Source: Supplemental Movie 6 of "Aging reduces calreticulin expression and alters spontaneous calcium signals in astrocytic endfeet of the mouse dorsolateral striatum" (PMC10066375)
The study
The authors image spontaneous calcium events in astrocyte endfeet beside blood vessels in acute brain slices from young, middle-aged and aging mice, and test which calcium sources feed them.

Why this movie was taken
It belongs to the endoplasmic reticulum store-depletion experiment; from the order of citation, the slice is from a middle-aged mouse (12-15 months, C57BL/6J). Astrocytes express the membrane-tethered calcium sensor Lck-GCaMP6f (apparently the grey channel; brighter when calcium rises). Blood vessels are labelled with tomato lectin (red). Single field, confocal, recorded at 1 frame per second; the printed clock runs 0 to 199 s. The label reads "No CPA" at the start and "20 uM CPA" at the end. CPA blocks the SERCA pump; the methods give 15 min of CPA before recording, so the clock probably skips that gap. Whether the "No CPA" part was in normal or zero-calcium solution is not stated. Scale bar 15 µm.

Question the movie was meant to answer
Do spontaneous calcium events next to the vessels differ between the recordings without and with CPA, and if so in number, brightness or duration?

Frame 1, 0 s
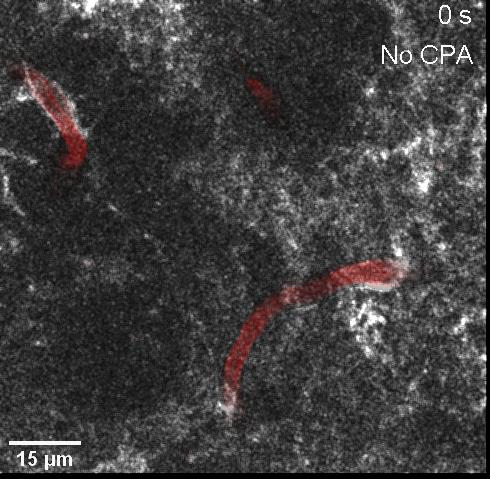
Astrocytes wrap the capillaries of this striatal slice with endfeet, thin sheets of membrane through which they exchange water, ions and signals with the vessel wall. The lectin-labelled segments are only about 4-6 µm wide, so they are capillaries passing in and out of the optical plane. Lck-GCaMP6f sits on the inner face of the astrocyte plasma membrane and so reports calcium just beneath it. It outlines endfoot membrane as a thin rim along the flank of the longer capillary, a cap where that vessel leaves the plane, and a sleeve around the upper-left one. The mottled signal between vessels comes from fine astrocyte processes; the dark areas are probably neuronal cell bodies or axon bundles.

In astrocytes generally, calcium rises when it enters across the plasma membrane or leaves the endoplasmic reticulum through IP3 receptors, and SERCA refills that store. CPA blocks SERCA, so the store leaks empty; events that depend on it should fade, while entry-driven ones should persist or even grow through store-operated entry.

For now the pump is unblocked. Several patches are bright, including the clump beside the longer capillary, but one frame cannot separate a calcium rise from dense membrane or high sensor expression. This is the reference for later changes.

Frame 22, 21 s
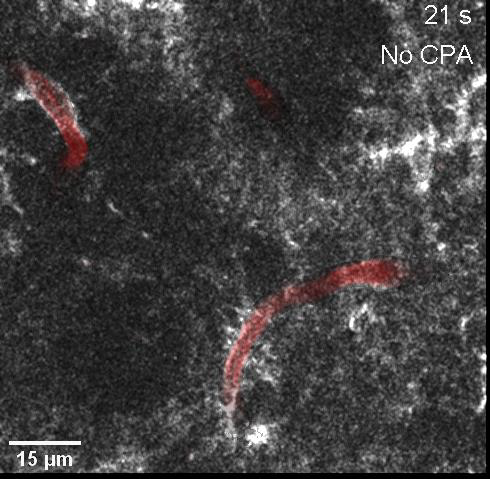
The endfeet are signalling locally and in turn: calcium falls at one end of the longer capillary before it rises at the other. At the upper end the endfoot rim and cap are bright for the first 5-6 s and recovered by about 12 s, and the branched astrocyte beyond them brightens weakly over 2-7 s. The clump beside the vessel fades far more slowly, down to a small loop by 21 s. This settles the earlier doubt: much of that brightness was elevated calcium, not just dense membrane.

Around the lower limb, a thin process beside the vessel brightens at 18 s. By 21 s both flanks and the membrane overlying the vessel are bright, along with a separate patch just past its end. Calcium may have spread from the process into the endfoot, or both may have risen together. The branched astrocyte processes far from this vessel also brighten by 21 s, so activity is not confined to endfeet.

A rise within about 3 s and a decline over several seconds or more suit either store release or membrane entry, with pumps clearing calcium afterwards. The capillary's width cannot be followed here, because its outline does not change from frame to frame.

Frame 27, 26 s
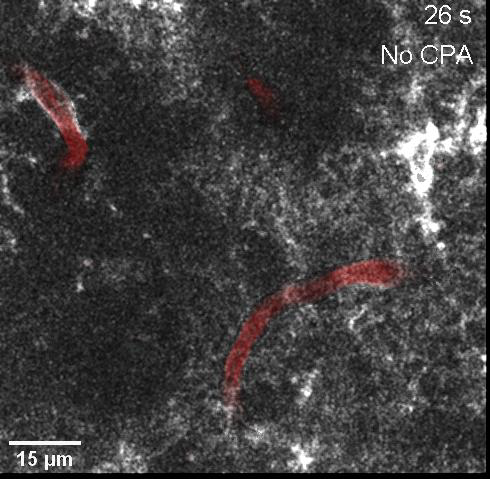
A calcium rise is now moving through the branched astrocyte beyond the upper end of the longer capillary. At 21 s its side branches are bright; by 23-24 s the compact hub where they meet, about 6 by 11 µm and probably the cell body, fills in. By 25-26 s a thin process leading toward the vessel lights up about 10 µm further on, while the branch on the far side fades. An advance of a few µm per second, with the signal staying strong, suggests regenerative release from the endoplasmic reticulum through IP3 receptors, though staggered membrane entry could look similar. The signal has not reached the capillary. The hub saturates the display, so its peak cannot be measured here.

The lower endfoot is recovering as calcium is cleared: its flanks and overlying membrane dim by 24-26 s, ending an event of roughly 6-8 s. The patch past its end fades as separate patches brighten nearby, which suggests either spread or independent microdomains.

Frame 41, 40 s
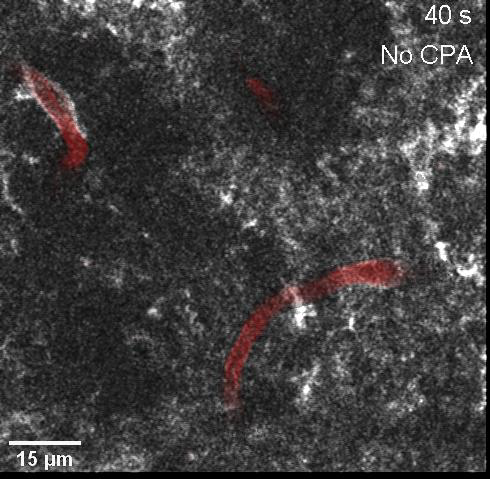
The astrocyte's calcium rise ends in stages. The process toward the vessel brightens further at its tip by 28-31 s and dims by 33-35 s, while the probable cell body stays bright until about 35 s and falls back between 38 and 40 s. Release or entry probably continues longer there, with pumps, including SERCA at this stage, then clearing the calcium.

As the tip brightens, the endfoot rim at the capillary's upper end also rises, at 28-31 s, and fades by about 35 s. The timing fits spread from that process into the endfoot, but a dim gap of several µm separates them, so the link could lie out of plane or the endfoot could have fired independently. A separate patch beyond the tip appears by 35 s and persists as the cell body fades, favouring local control.

By 40 s another endfoot event has begun at the capillary's bend: membrane beside and across the vessel brightens within about 2 s, while the lower limb stays quiet.

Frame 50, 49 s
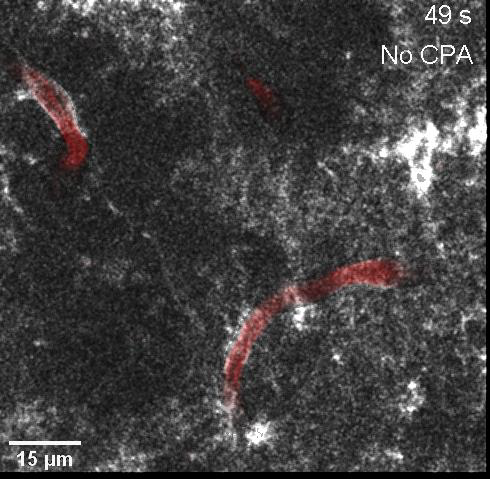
The same sites are firing again, so whatever supplies their calcium recovers within about half a minute. In the branched astrocyte, a side branch brightens at 46 s, then the probable cell body fills by 48 s and saturates by 49 s, roughly 24 s after its first rise. Branches again lead the cell body, suggesting that events start in the processes and recruit the soma. If this is store release, the interval would allow IP3 receptors to recover and SERCA to refill the store. The process toward the vessel has not joined in, and the patch beyond it has faded.

The endfoot at the capillary's lower limb also repeats. Membrane at its end brightens from 42 s, the patch just beyond appears by 48 s, and the flank and overlying membrane rise within about a second, by 49 s. That last step looks more like near-synchronous activation than slow diffusion. The bend event meanwhile subsides by 46-48 s, then partly revives.

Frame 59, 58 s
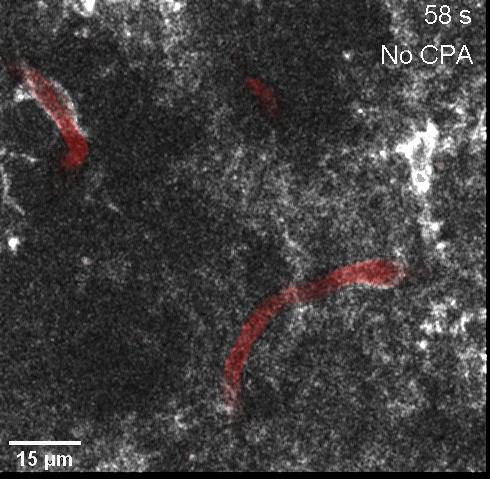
The branched astrocyte's second calcium rise follows much the same route as its first. With the probable cell body still bright, the process toward the capillary lights up at 50 s and reaches its tip by 52-55 s, while side branches fade from about 54 s. The endfoot rim and cap at the capillary's upper end then rise at 52-54 s and weaken by 58 s. This sequence and its lag of a few seconds have now occurred twice, and a fine strand just above the cap also brightens at 52 s. That strengthens the case for spread from soma to endfoot, probably by regenerative store release, although a continuous connection is not visible.

The lower endfoot runs its own course. A branched process on its inner flank joins at 50-52 s, after the endfoot, so it is probably recruited rather than the trigger. The flank and the patch beyond it recover by 55-56 s, again a roughly 7 s event. Unrelated microdomains come and go in the surrounding processes.

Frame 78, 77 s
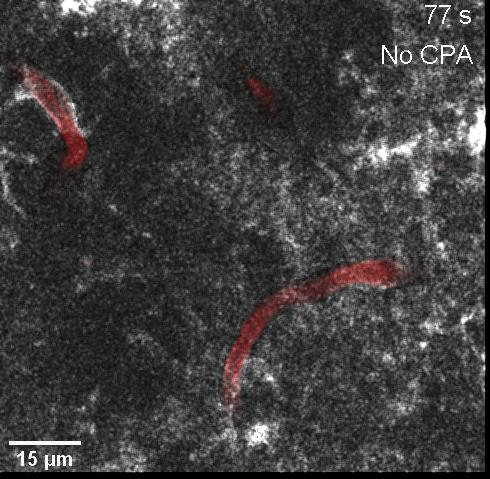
The branched astrocyte ends its second calcium rise and, after a pause, begins a third from its branches. Its probable cell body is still bright at 61 s but mostly recovered by 64 s, so this rise lasted about 15 s, like the first. The process toward the capillary dims over the same seconds. The cell stays near baseline until about 74 s; by 77 s a side branch and a patch at the field edge are bright while the cell body has barely risen. That is the third branch-first start, about 30 s after the last, consistent with a store that refills between releases, though rhythmic input could also pace it.

While the soma rests, the endfeet fire on their own: the flanks and overlying membrane of the lower limb and the patch at the bend brighten together from about 64 s, peak at 66-67 s and recover by about 71 s, at roughly half the strength of their earlier events. Endfoot signalling here therefore needs no rise in this cell body.

Membrane at the capillary's lower end and a patch just beyond brighten by 74 s, and the patch intensifies by 77 s. The inner-flank process is now bright while the endfoot flank has risen little, which weakens my earlier view that the endfoot recruits it. The upper-left sleeve stays steadily bright, so it probably reflects dense sensor-bearing membrane.

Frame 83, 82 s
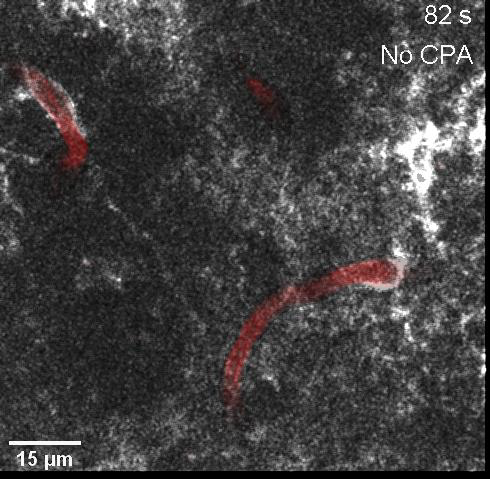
The branched astrocyte's third calcium rise moves from its side branch into the probable cell body and on toward the capillary, about 31 s after the second. The upper part of the cell body brightens at 78 s, the rest fills at 79 s and it saturates by 80 s, while the side branch fades. At 79 s a bright outline surrounds a dimmer interior, as expected for a membrane-tethered sensor on a soma.

The endfoot at the capillary's upper end again joins, but its rim starts rising at 80 s and its cap is clear by 81 s, before the process toward the vessel brightens strongly to its tip at 82 s. That weakens my case for spread along this process. The soma may reach the endfoot through an out-of-plane branch, or a shared signal such as IP3 may trigger both.

At the lower end, the inner-flank process and the patch beyond fade by 81-82 s, with only weak endfoot involvement.

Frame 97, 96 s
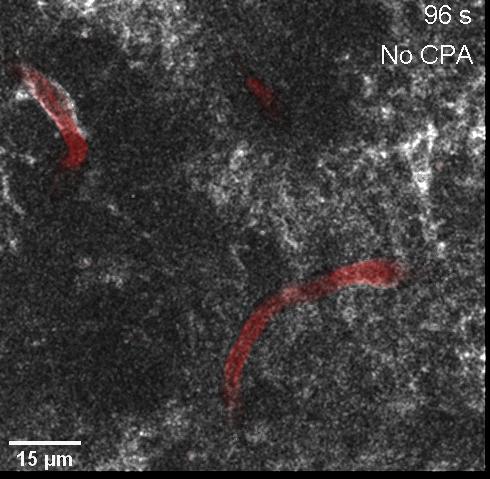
The astrocyte's third calcium rise shuts down from its edges inward. The endfoot rim and cap at the capillary's upper end are still bright at 82-84 s, weaken by 87 s and are largely recovered by 89 s, an event of about 7 s. The process toward the vessel brightens to its furthest tip at 84 s and fades over 87-91 s, while the probable cell body stays bright until about 91 s and falls back by 96 s, after roughly 16 s. The endfoot thus declines while the process tip is still bright, further evidence that this visible process does not simply feed it. Thin endfoot membrane, with its small volume and large surface, probably clears calcium faster; the soma may also sustain release for longer.

The lower-limb endfoot is quiet from about 84 s. Its events so far began near 19, 49 and 64 s, with a weak one near 76 s, so it keeps no fixed rhythm and does not follow the soma. Fine processes between the vessels brighten patchily from 87-89 s, as separate microdomains. Without CPA, the soma has now completed three similar cycles.

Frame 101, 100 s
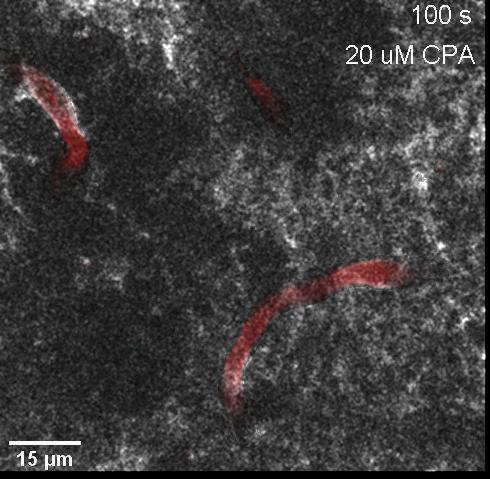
The branched astrocyte completes its third recovery: its upper branches dim by 97-98 s, leaving a small bright spot at the lower end of the probable cell body, which looks much the same at 100 s. That residue is probably dense sensor-bearing membrane or modestly raised calcium.

The label changes to CPA at 100 s, but the tissue does not. Astrocyte branches, dark areas and fine processes continue unbroken from the preceding frames, although 15 min of drug exposure should separate them. This is most likely the last frame before CPA, labelled one frame early, so it says nothing yet about resting calcium with SERCA blocked.

Meanwhile the lower-limb endfoot begins another event: membrane over and beside the capillary rises from about 98 s and is some 40% above rest by 100 s. It starts under the "No CPA" label and presumably with the pump still working, so I would not credit it to the drug. A process tip near the tissue's upper edge also brightens. The next minute must show whether the soma's roughly 30 s cycle survives.

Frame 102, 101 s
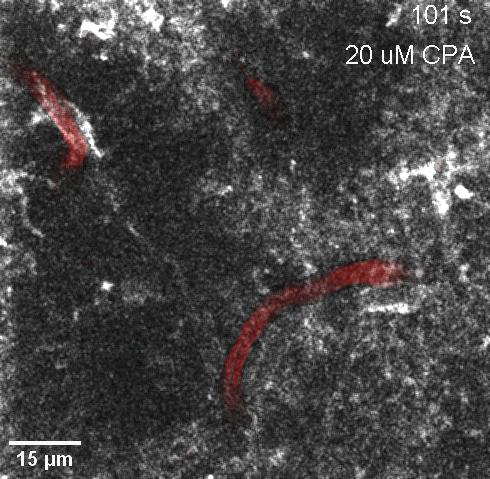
The slice has now jumped about 15 min into SERCA block, so the changes are not one-second events. Astrocyte landmarks across the field move together by about 6 µm but keep their shapes, so the tissue has shifted sideways with little change of depth. The lectin outline has not moved at all: it is a still image laid over both recordings, and the true capillary now lies about 6 µm from it, toward the inside of the bend.

Read that way, the rod about 9 µm long near the longer capillary is the endfoot rim at its upper end, and the strip on one flank of the upper-left vessel is part of its sleeve. Both are bright, while the endfoot along the lower limb is dim.

With stores presumably drained, some astrocyte membrane is still bright. The branched astrocyte's side branch is as strong as in its rises before CPA, the lower lobe is bright too, and a compact patch beside them was not there before. These sites could reflect ongoing entry or raised resting calcium. Only their later rise and fall can show which are active.

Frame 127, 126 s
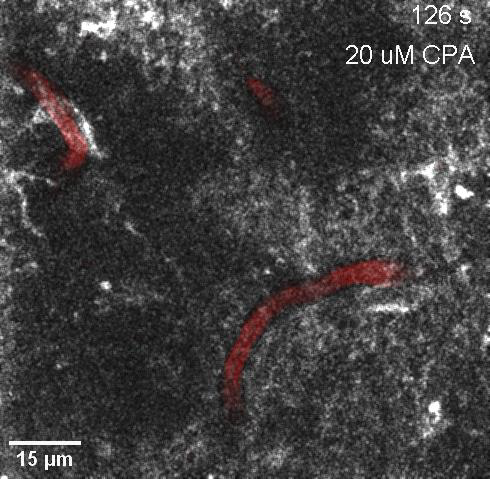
With SERCA blocked, the astrocytes have become much quieter, as expected if their large, repeating calcium rises drew on the endoplasmic reticulum. The branched astrocyte's side branch falls to rest by about 106 s and rises again briefly at 118-122 s, but the probable cell body never fills and no rise travels toward the capillary. Before CPA its longest pause was about 16 s, so 25 s of silence suggests its cycle is interrupted while triggers in the branch persist. A slight dimming over the first 5 s is shared by neuropil across the field and is not specific to this cell.

With the vessel's true position taken into account, the upper end and lower limb of the longer capillary show no endfoot event, and only a faint, small flicker appears at the bend. The upper endfoot rim, the patch beside the astrocyte and the upper-left sleeve stay nearly constant, so they are probably dense sensor-bearing membrane or steadily raised calcium.

Signalling is not abolished: a process patch about 40 µm from the capillary's lower end lights up between 109 and 114 s, peaks near 118 s and is still bright at 126 s without spreading. The same site fired before CPA, at 42-50 s, to a similar brightness but for only about 8 s. Membrane entry could sustain it, with SERCA block slowing clearance.

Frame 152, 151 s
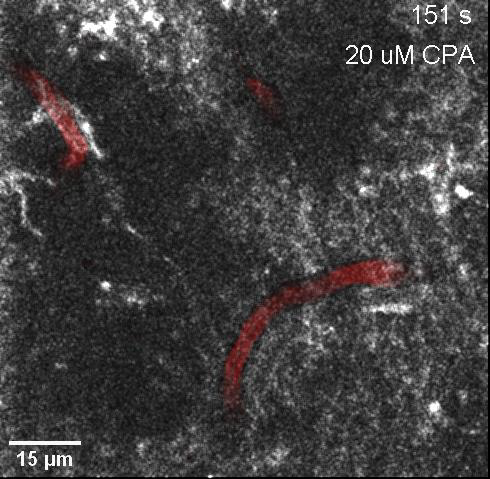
With SERCA blocked, the branched astrocyte still produces local calcium signals but no cell-wide rise. Its side branch brightens by 130 s, stays bright to about 141 s and weakens by 147 s, and a small spot near its outer end appears by 151 s. Before CPA, this kind of branch activity led into the cell body; now the cell body does not fill and the process toward the capillary stays quiet. Fifty seconds without a cycle, against an earlier period of about 30 s, strengthens the case that store release amplified branch signals into cell-wide waves. The triggers probably include membrane entry or residual store calcium.

One endfoot event does occur beside the longer capillary. At its true bend, where the endfoot fired at 40, 49 and 66 s before CPA, a patch rises within about 2 s at 137 s and stays up for some 12 s. It covers only about a quarter of the area of the 40 s event, but lasts longer than that event's 4-5 s. The upper end and lower limb stay quiet.

A compact microdomain near the side branch brightens at 137-146 s, and another patch across the tissue by 147 s. The distant process patch has shrunk to a small spot by 138 s: its event lasted about 21 s at half height, against 8 s at the same site before CPA. One event each cannot prove it, but this fits slower clearance.

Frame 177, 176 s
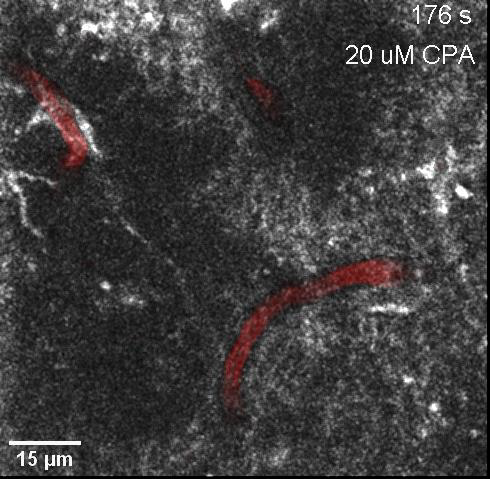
With SERCA blocked, the branched astrocyte keeps making local signals that fail to become cell-wide waves. Its side branch strengthens modestly around 159-168 s and weakens again by 176 s, yet the probable cell body does not fill and the process toward the capillary stays quiet. The branch was also bright at 101, 120 and about 133 s, so these signals come at uneven intervals of roughly 13-30 s: triggering persists without a clear rhythm, while amplification from the store appears lost. The small spot at the branch's outer end has gone by 155 s.

At the longer capillary's upper end and lower limb the endfeet still show no event, about 75 s into this recording. The small patch at the true bend is not resting signal: it subsides by 160-163 s and brightens again from about 166 s, still raised at 176 s. It is a weak, slow endfoot microdomain confined to a few µm.

Elsewhere, fine processes between the vessels brighten after 165 s, and a point-like microdomain about 20 µm from the capillary's upper end appears by 168 s and persists without spreading. Residual store release or membrane entry could produce them.

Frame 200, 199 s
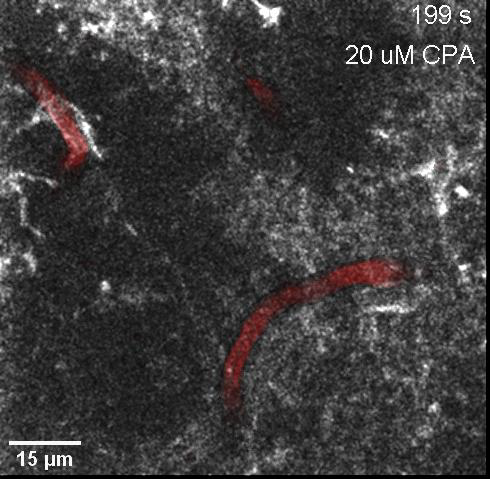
With SERCA blocked, the longer capillary's upper end and lower limb stay without an endfoot event to the end, about 99 s of recording, whereas before CPA both fired repeatedly. Only the bend keeps a small, weak signal, which fades by about 187 s. The branched astrocyte also never regains its cell-wide rise, and in these last seconds even its side branch stays close to rest.

Small local signals persist. A process at the tissue's upper edge brightens over 183-188 s and stays bright through 199 s, while the point-like microdomain beyond the capillary dims from about 177 s. The strongest is a process about 20 µm from the upper-left vessel, which more than doubles in brightness at 195-196 s and is already falling by 199 s. The same spot flashed at 2-5 s, before CPA, for a similar few seconds, so a brisk local event survives the block. Membrane entry or residual store calcium could feed it.

In this field, CPA therefore mainly reduces the number of endfoot events, suggesting that most need store release; the little that remains at the bend is too small a sample to compare brightness or duration. The tissue returns to nearly the same plane, so lost focus is an unlikely cause, but without washout or a time control, slice rundown over the gap could contribute.

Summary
Astrocyte endfeet wrap capillaries, and Lck-GCaMP6f reports calcium beneath their membrane. Without CPA, a branched astrocyte repeats cell-wide calcium rises 25-32 s apart: side branches lead and the probable soma fills around 22, 47 and 79 s. The longer capillary's upper endfoot brightens during each rise (28-31, 52-54, 80-84 s), while the lower limb (19-25, 49-54, 64-70 s, weakly 76-82 s) and the bend (40, 49, 66 s) fire on their own. Store release probably amplifies branch signals, with SERCA refilling the store. The frame at 100 s carries the CPA label but still belongs to this recording.

In CPA (101-199 s), branch signals and isolated microdomains remain, but the soma never fills.

The tissue shifts about 6 µm between recordings in nearly the same plane, whereas the lectin outline is one still image. The "rod" is therefore the upper endfoot rim, steadily bright, and the patch inside the drawn bend is endfoot membrane at the true bend.

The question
Yes for number: endfoot events fall steeply with CPA. After realignment, rises of at least 40% in 2.5 µm patches on and beside the vessels drop from 124-132 to 2. From 101 to 199 s the upper end and lower limb never fire; only a small patch at the bend rises (137-149 s, and weakly again from 166 s), over about a quarter of the area of its 40 s event. It lasts about 12 s instead of 4-5 s, but so few events, and saturated bright sites before CPA, leave brightness and duration undecided. The matching plane makes lost focus unlikely. One field without vehicle control or washout cannot exclude rundown during the gap, although activity did not fall steadily in the untreated recording. Of two other CPA movies of this study, one shows fewer but persisting vessel-side rises; the other is too noisy to judge.

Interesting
1. Branches lead the soma by about 2-4 s in three cycles, and branch signals (falling from 101 s, then near 120, 133 and 163 s) outlast the cell-wide rises in CPA. Branches may trigger and stores amplify. Confidence is moderate for the order, low for the mechanism. Test: IP3R2-knockout astrocytes, or local IP3 uncaging in a branch versus the soma.

2. The upper endfoot recovers after about 7 s in the third cycle, while the soma stays high for about 16 s. Endfeet may clear calcium faster or receive briefer release. Confidence is moderate for timing, since the soma saturates. Test: unsaturated line scans, with plasma-membrane calcium pump or Na+/Ca2+ exchanger block.

3. Two sites away from the longer capillary fire both without and with CPA. The distant patch reaches similar brightness but lasts about 21 s in CPA (111-132 s) against 8 s before (42-50 s), while a process near the upper-left vessel flashes for a few seconds both times (2-5 and 195-199 s). Some microdomains may need no refilled store, and SERCA may speed recovery only at some sites. Confidence is low to moderate, with about one event per condition. Test: registered recordings in CPA with and without external calcium.

